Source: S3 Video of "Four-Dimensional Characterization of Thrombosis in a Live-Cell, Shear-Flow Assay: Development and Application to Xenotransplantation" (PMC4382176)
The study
The authors grow confluent pig aortic endothelial cells in microfluidic channels, perfuse them with whole blood under controlled shear flow, and image labelled blood cells over time to develop an assay of blood-endothelium interactions.

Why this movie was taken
It shows one channel lined with GalTKO endothelium (pig cells lacking the Gal antigen; apparently cell line 15502), for comparison with wild-type endothelium, filmed separately. The perfusate is heparinized human blood at 5 dynes/cm2 and 37°C. The grey-scale signal is calcein-AM, added to the blood to stain platelets and leukocytes; the endothelium was not separately labelled. Single panel, the most proximal field of the perfusion chamber, widefield fluorescence, 100x magnification, 100 ms exposure; the authors treat streaks as artifacts to be filtered out. One image every 30 s; printed clock (min:s) from 00:30 to 49:00. No scale bar; the channel is stated to be 0.35 mm wide. Flow direction is not stated.

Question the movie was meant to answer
Do labelled blood cells attach to or accumulate on GalTKO endothelium under flow, and if so where, when and how much?

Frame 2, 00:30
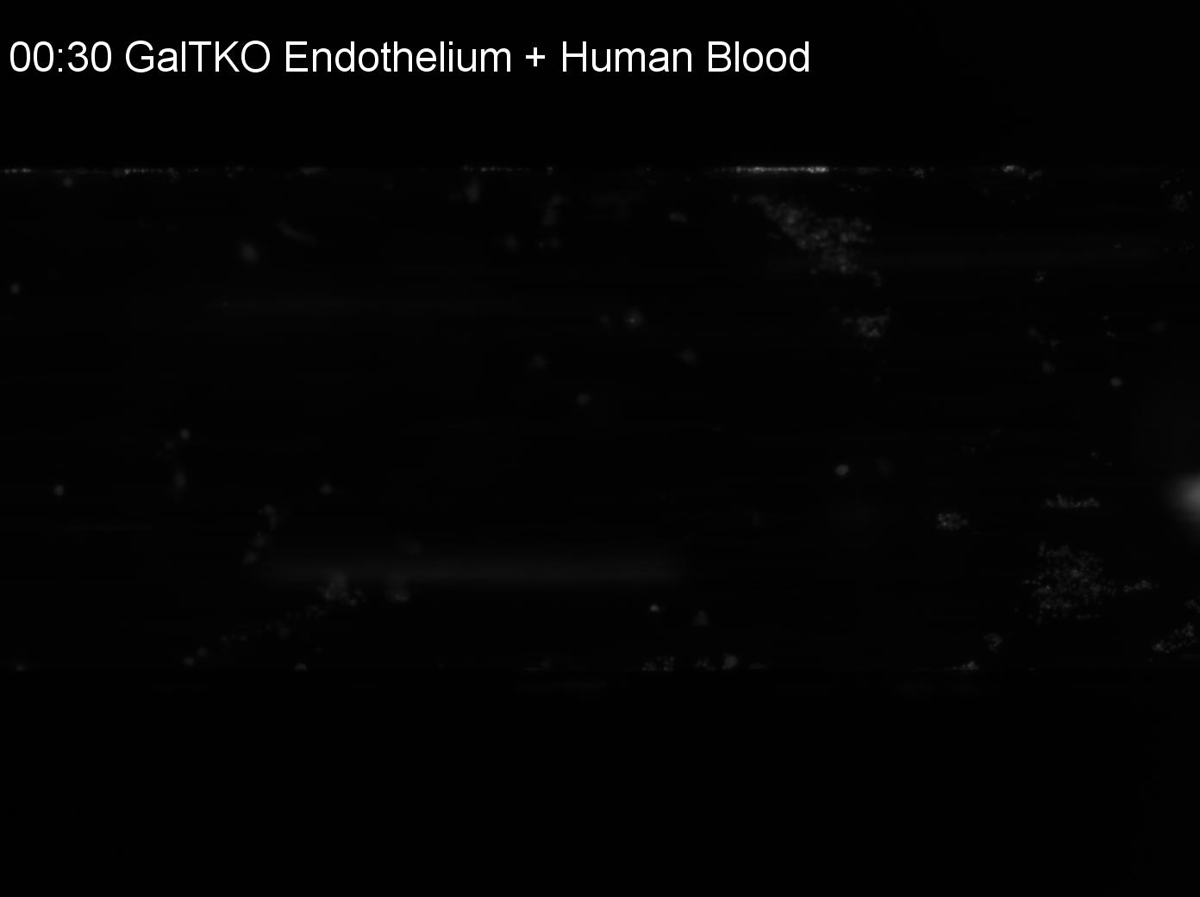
Pig aortic endothelial cells line this channel as a confluent sheet, dark here because only the blood carries dye. Intact endothelium normally keeps blood fluid: nitric oxide, prostacyclin and CD39 restrain platelets, and thrombomodulin restrains thrombin. Human blood challenges that state. Its preformed anti-Gal antibodies can bind wild-type pig cells, fix complement and activate them; GalTKO cells lack that target. From other work, non-Gal antibodies and mismatches remain, including pig von Willebrand factor, which binds human platelet GPIb unusually readily. Heparin limits thrombin and fibrin, so the movie mainly tests cell adhesion under low, vein-like shear.

At 00:30 most of the lining is free of labelled cells, but adhesion is not zero. Scattered compact spots stay sharp through the 100 ms exposure, so these cells are arrested or nearly so; the larger are possibly leukocytes. Finely granular patches, probably groups of platelets, lie toward one end of the field and along the side walls, perhaps where endothelium is thin or matrix is exposed. The long smears are cells carried past during the exposure, confirming flow along the channel. One frame cannot say whether the attached cells will stay, detach or recruit others, or whether some arrived before the clock began.

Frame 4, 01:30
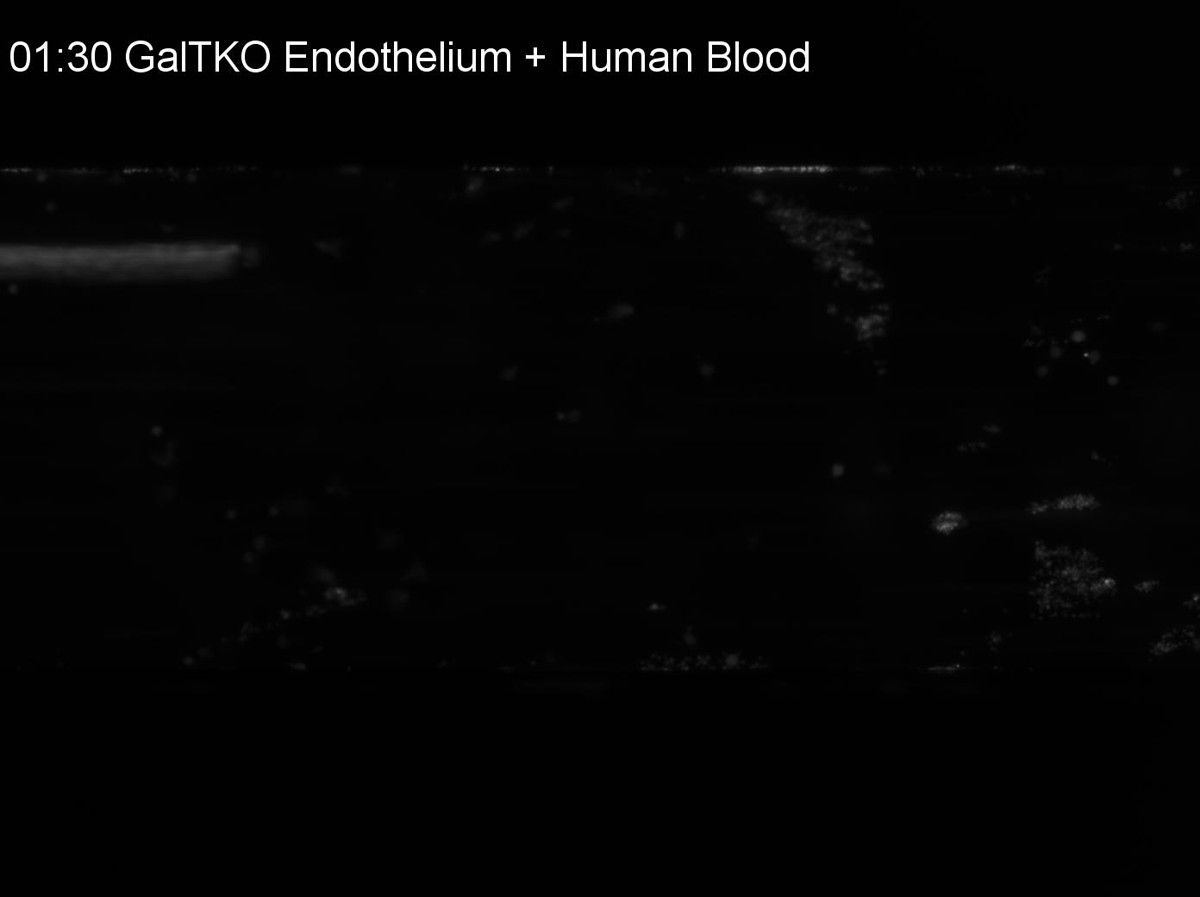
The platelets' grip is already site-selective: the granular patches hold and gain platelets, while single cells on the rest of the lining come and go. In the patch slanting away from one side wall, new granules narrow the gap to its smaller neighbour without closing it. A small nearby patch is denser and brighter, and granules have multiplied along part of the opposite wall. Probably platelets are held there by GPIb on von Willebrand factor, or by exposed matrix, then by integrin αIIbβ3, with each bound platelet offering a surface for the next.

At least one isolated cell seen at 00:30 was gone within 30 s, while another stayed put and gained several rounded neighbours, possibly leukocytes captured through selectins and integrins. If the channel's 0.35 mm width sets the scale, the longest streaks imply passing cells at about 3 mm/s, so the attached cells are resisting real flow. Most of the endothelium remains clear, arguing against uniform activation so far.

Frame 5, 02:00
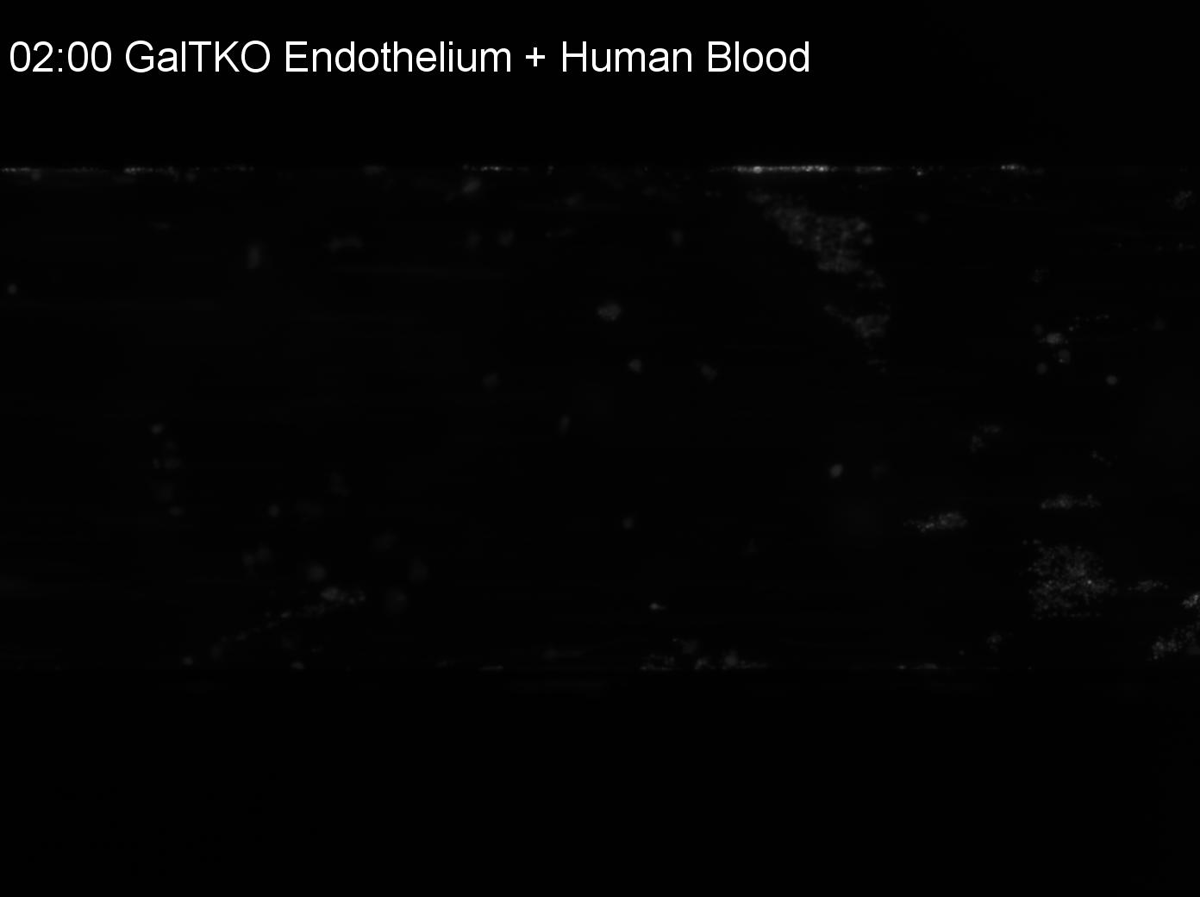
Attached cells are already divided into fixed and mobile ones. About a third of those that can be matched hold their place to within 2 µm, including the bright cell and its dim partner in mid-channel, so firm arrest is common. Several others, mostly in the half of the lining nearest the slanting patch's wall, have moved about 6-14 µm in 30 s, many of them the same way along the flow axis, and the mid-channel ones change shape. Slow crawling or creeping under shear would fit; rolling through selectins alone is usually much faster. Turnover continues too, with new cells appearing and others lost.

The platelet patches are less stable than they looked. The slanting patch's gap is wide again, so the partial filling at 01:30 did not last; GPIb bonds release readily until integrins lock, which probably explains it. The small dense cluster has become longer along the flow axis, perhaps pulled out by shear or joined by new platelets. The largest patch is essentially unchanged. Granules near one side wall now form a more continuous oblique line, possibly following an endothelial border or exposed matrix.

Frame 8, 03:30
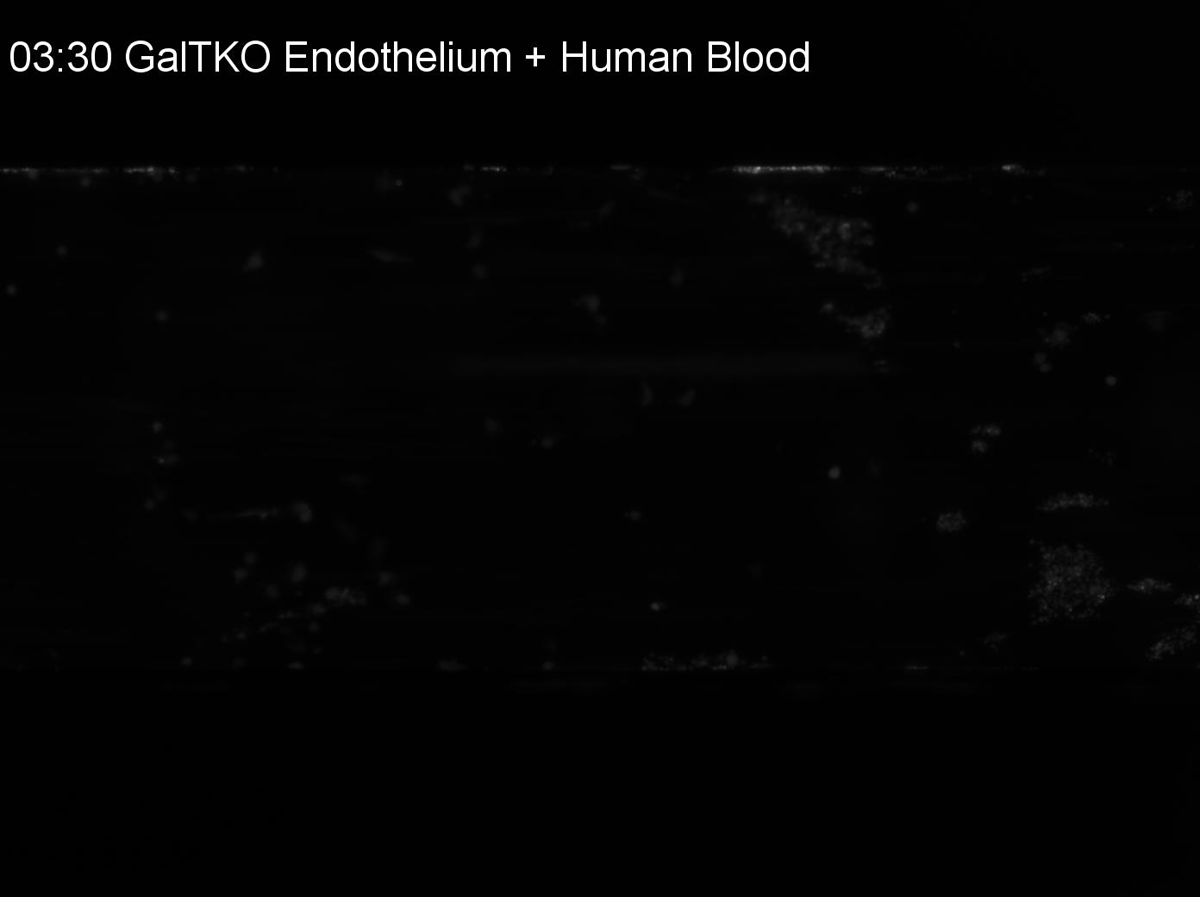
Many of the rounded cells are crawling over the endothelium, which identifies them more firmly as leukocytes. A mid-channel pair shifts across the flow toward one side wall while changing from rounded to elongated, and the bright cell nearby shifts slightly and puts out a protrusion. If the channel width sets the scale, one of the pair covers roughly 20-25 µm in 90 s, near known neutrophil crawling speeds. Shear or rolling should carry cells along the channel, so cross-flow movement points to active migration, probably by actin-driven protrusion with β2 integrins gripping endothelial ICAM-1. The movement seen at 02:00 is therefore better explained by crawling than by passive creep. Other spots stay fixed.

The platelet patches barely enlarge, and the slanting patch keeps its gap. The small cluster that had lengthened is compact again, through platelet loss or contraction. A few new cells attach singly, so the crawling does not yet amount to broad accumulation.

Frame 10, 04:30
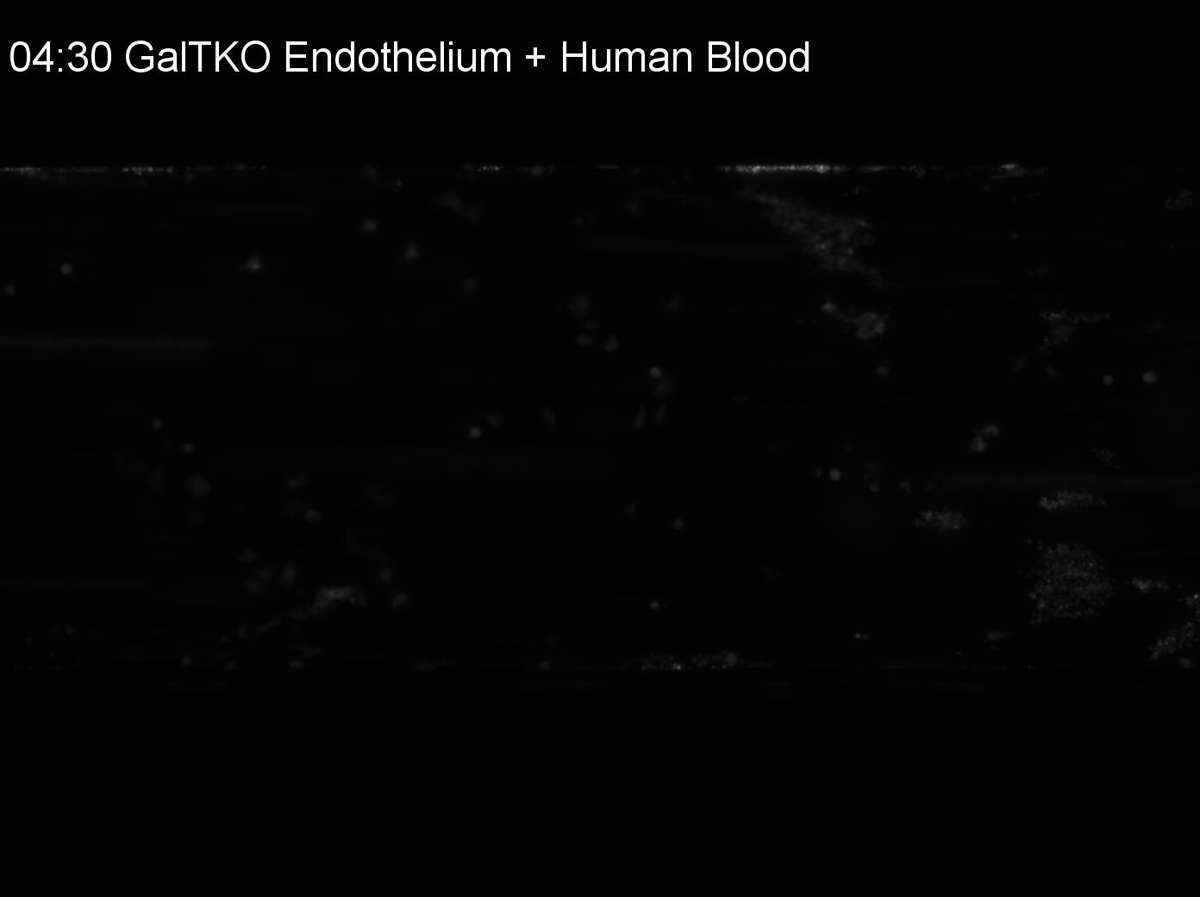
The endothelium is now capturing leukocytes faster than it loses them in mid-channel, and several newcomers settle within a cell or two of leukocytes already attached. Two bright, round cells arrived beside the crawling pair between 03:30 and 04:00. By 04:30 one is still round, while the other has apparently become dimmer and irregular in the same place. That fits arrest followed by flattening within about 30 s, probably as β2 integrins engage and actin spreads the cell, though replacement by another cell is possible. The original pair draws closer together and keeps crawling across the flow in the same direction, by another 10-15 µm in 60 s. Such persistence across the flow supports directed migration rather than random jostling. Another round cell lands beside a settled neighbour, perhaps through locally activated endothelium or leukocyte-to-leukocyte tethering by L-selectin and PSGL-1.

The platelet patches mostly hold their outlines, and the slanting patch keeps its gap. The small cluster has lengthened along the flow again, so its earlier compaction was not lasting consolidation; it probably gains, loses or rearranges platelets under shear.

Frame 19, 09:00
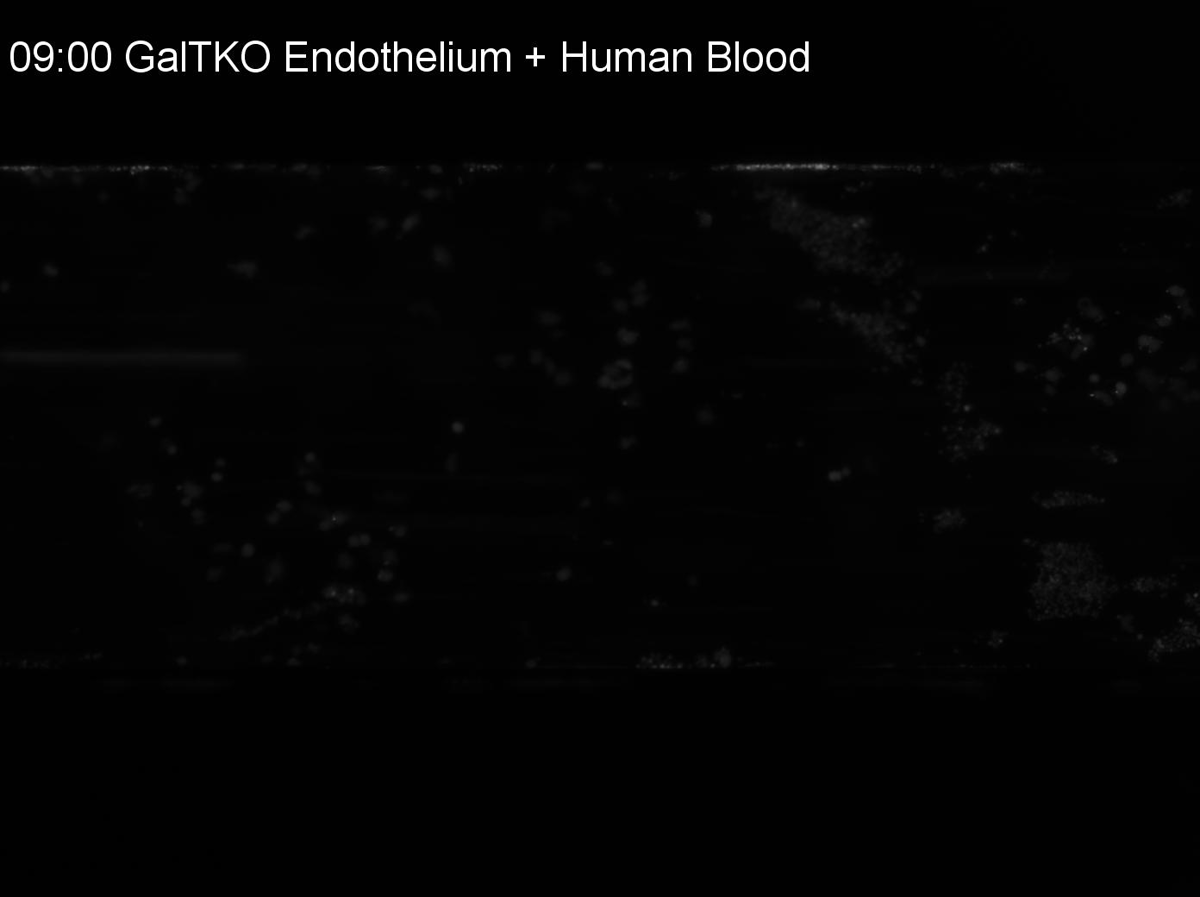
The GalTKO endothelium is now accumulating leukocytes, but in separate neighbourhoods rather than evenly. The mid-channel group and the one near a side wall both gain cells. A third forms beside the platelet patches, growing from a few cells to more than a dozen, mostly after 06:00. Cells in these groups keep changing position, so crawling continues while arrivals outpace losses. Such clustering suggests locally raised selectins, ICAM-1 or chemokines, or recruitment by bound leukocytes and platelets; the movie cannot separate these.

Platelets are also claiming new ground. Between 06:00 and 07:00 a compact clump gives way to a wider, granular patch, and a column of platelets appears beside it by 07:30 and persists. The slanting patch's lower part broadens toward it. Meanwhile the largest patch keeps its outline, as though its adhesive area is already covered. That pattern would fit thin platelet layers on newly exposed matrix, perhaps where endothelial cells retract, though unlabelled endothelium leaves this a guess. The small cluster that lengthened by 04:30 is compact again.

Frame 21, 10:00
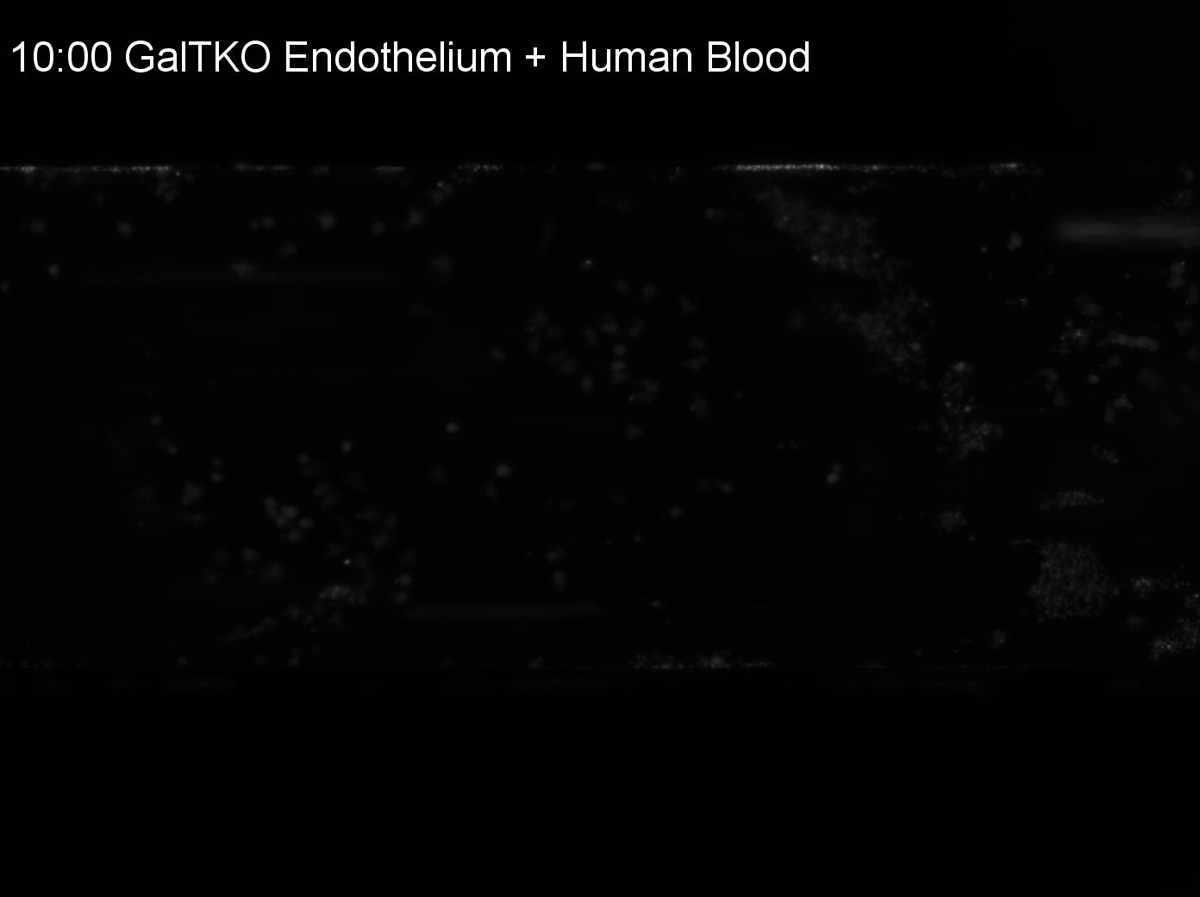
Platelets are enlarging some existing footholds, while leukocytes gather and redistribute on the endothelium between them. The slanting patch's lower part gains granules that partly bridge its gap to the main body, and the column and neighbouring granular patch become nearly continuous. Growth along existing edges fits capture on exposed matrix or von Willebrand factor, reinforced by platelet-platelet bonds through αIIbβ3. The largest patch still does not spread.

The leukocyte groups in mid-channel and toward the side wall become denser. A tight mid-channel cluster opens out, consistent with crawling after capture. The group beside the platelet patches mainly rearranges, with several cells becoming elongated. There, two neighbouring rounded cells at 09:30 give way by 10:00 to a granular strip along the flow axis, perhaps platelets replacing or covering them. A granular line also newly reaches one wall.

Very bright, thick bodies cross at 09:30, possibly circulating cell aggregates; they do not stay, and their origin is unknown.

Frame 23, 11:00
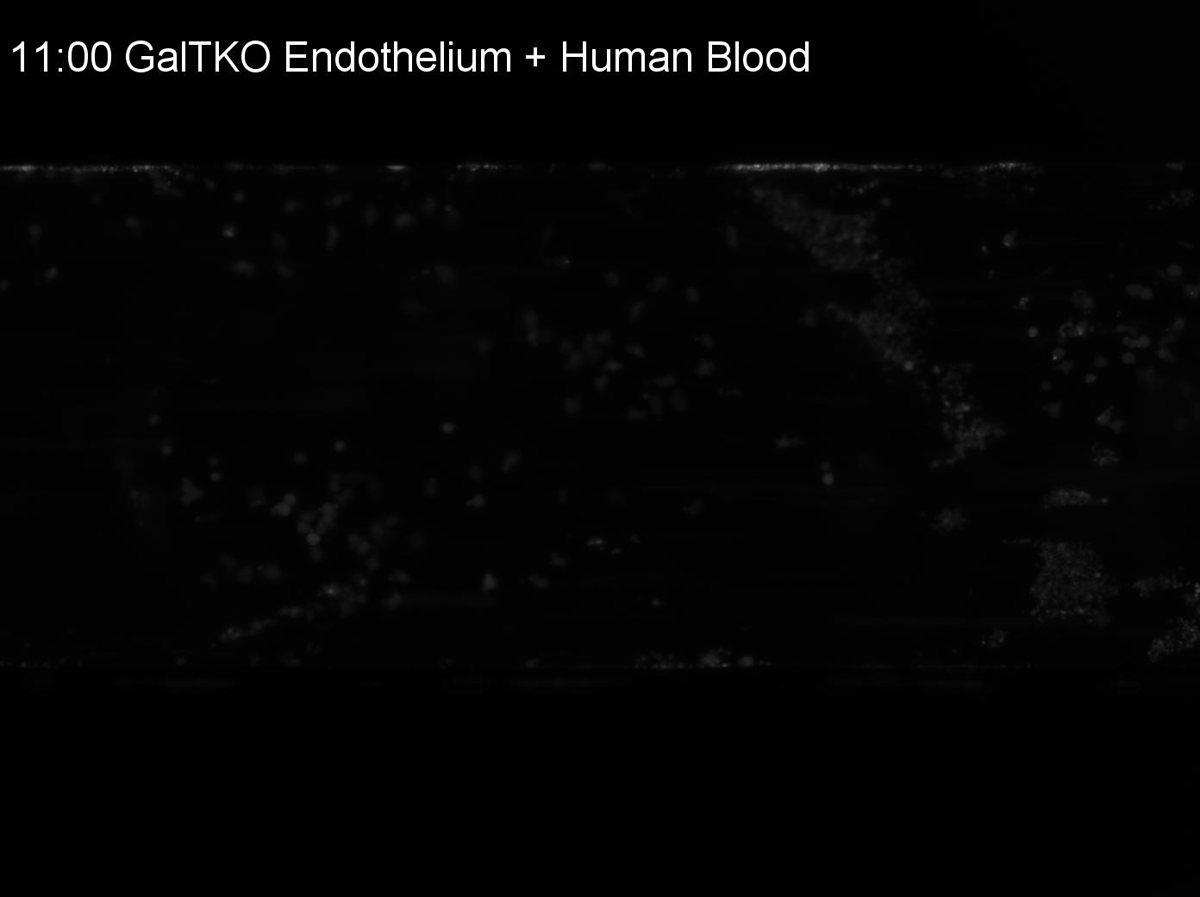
The endothelium is holding more leukocytes, and they are spreading apart after capture. Beside the platelet patches, cells lie in a close row and an oblique chain at 10:30, then by 11:00 sit as separate rounded or irregular cells. The chain runs partly across the flow, so its dispersal fits crawling better than shear carrying cells along, though swaps between frames cannot be excluded. Several leukocytes also now occupy a sparser stretch near one side wall, so capture is widening beyond the first neighbourhoods.

This corrects my 10:00 reading: neither the granular strip nor the line reaching the wall lasted. Separate rounded cells occupy both places, so these were probably transient strings of platelets or leukocytes rather than new platelet footholds.

Platelets still consolidate the slanting patch. The bridge to its lower part persists and fills in, probably through αIIbβ3 links, while the neighbouring column gains a short tail. The largest patch keeps its outline.

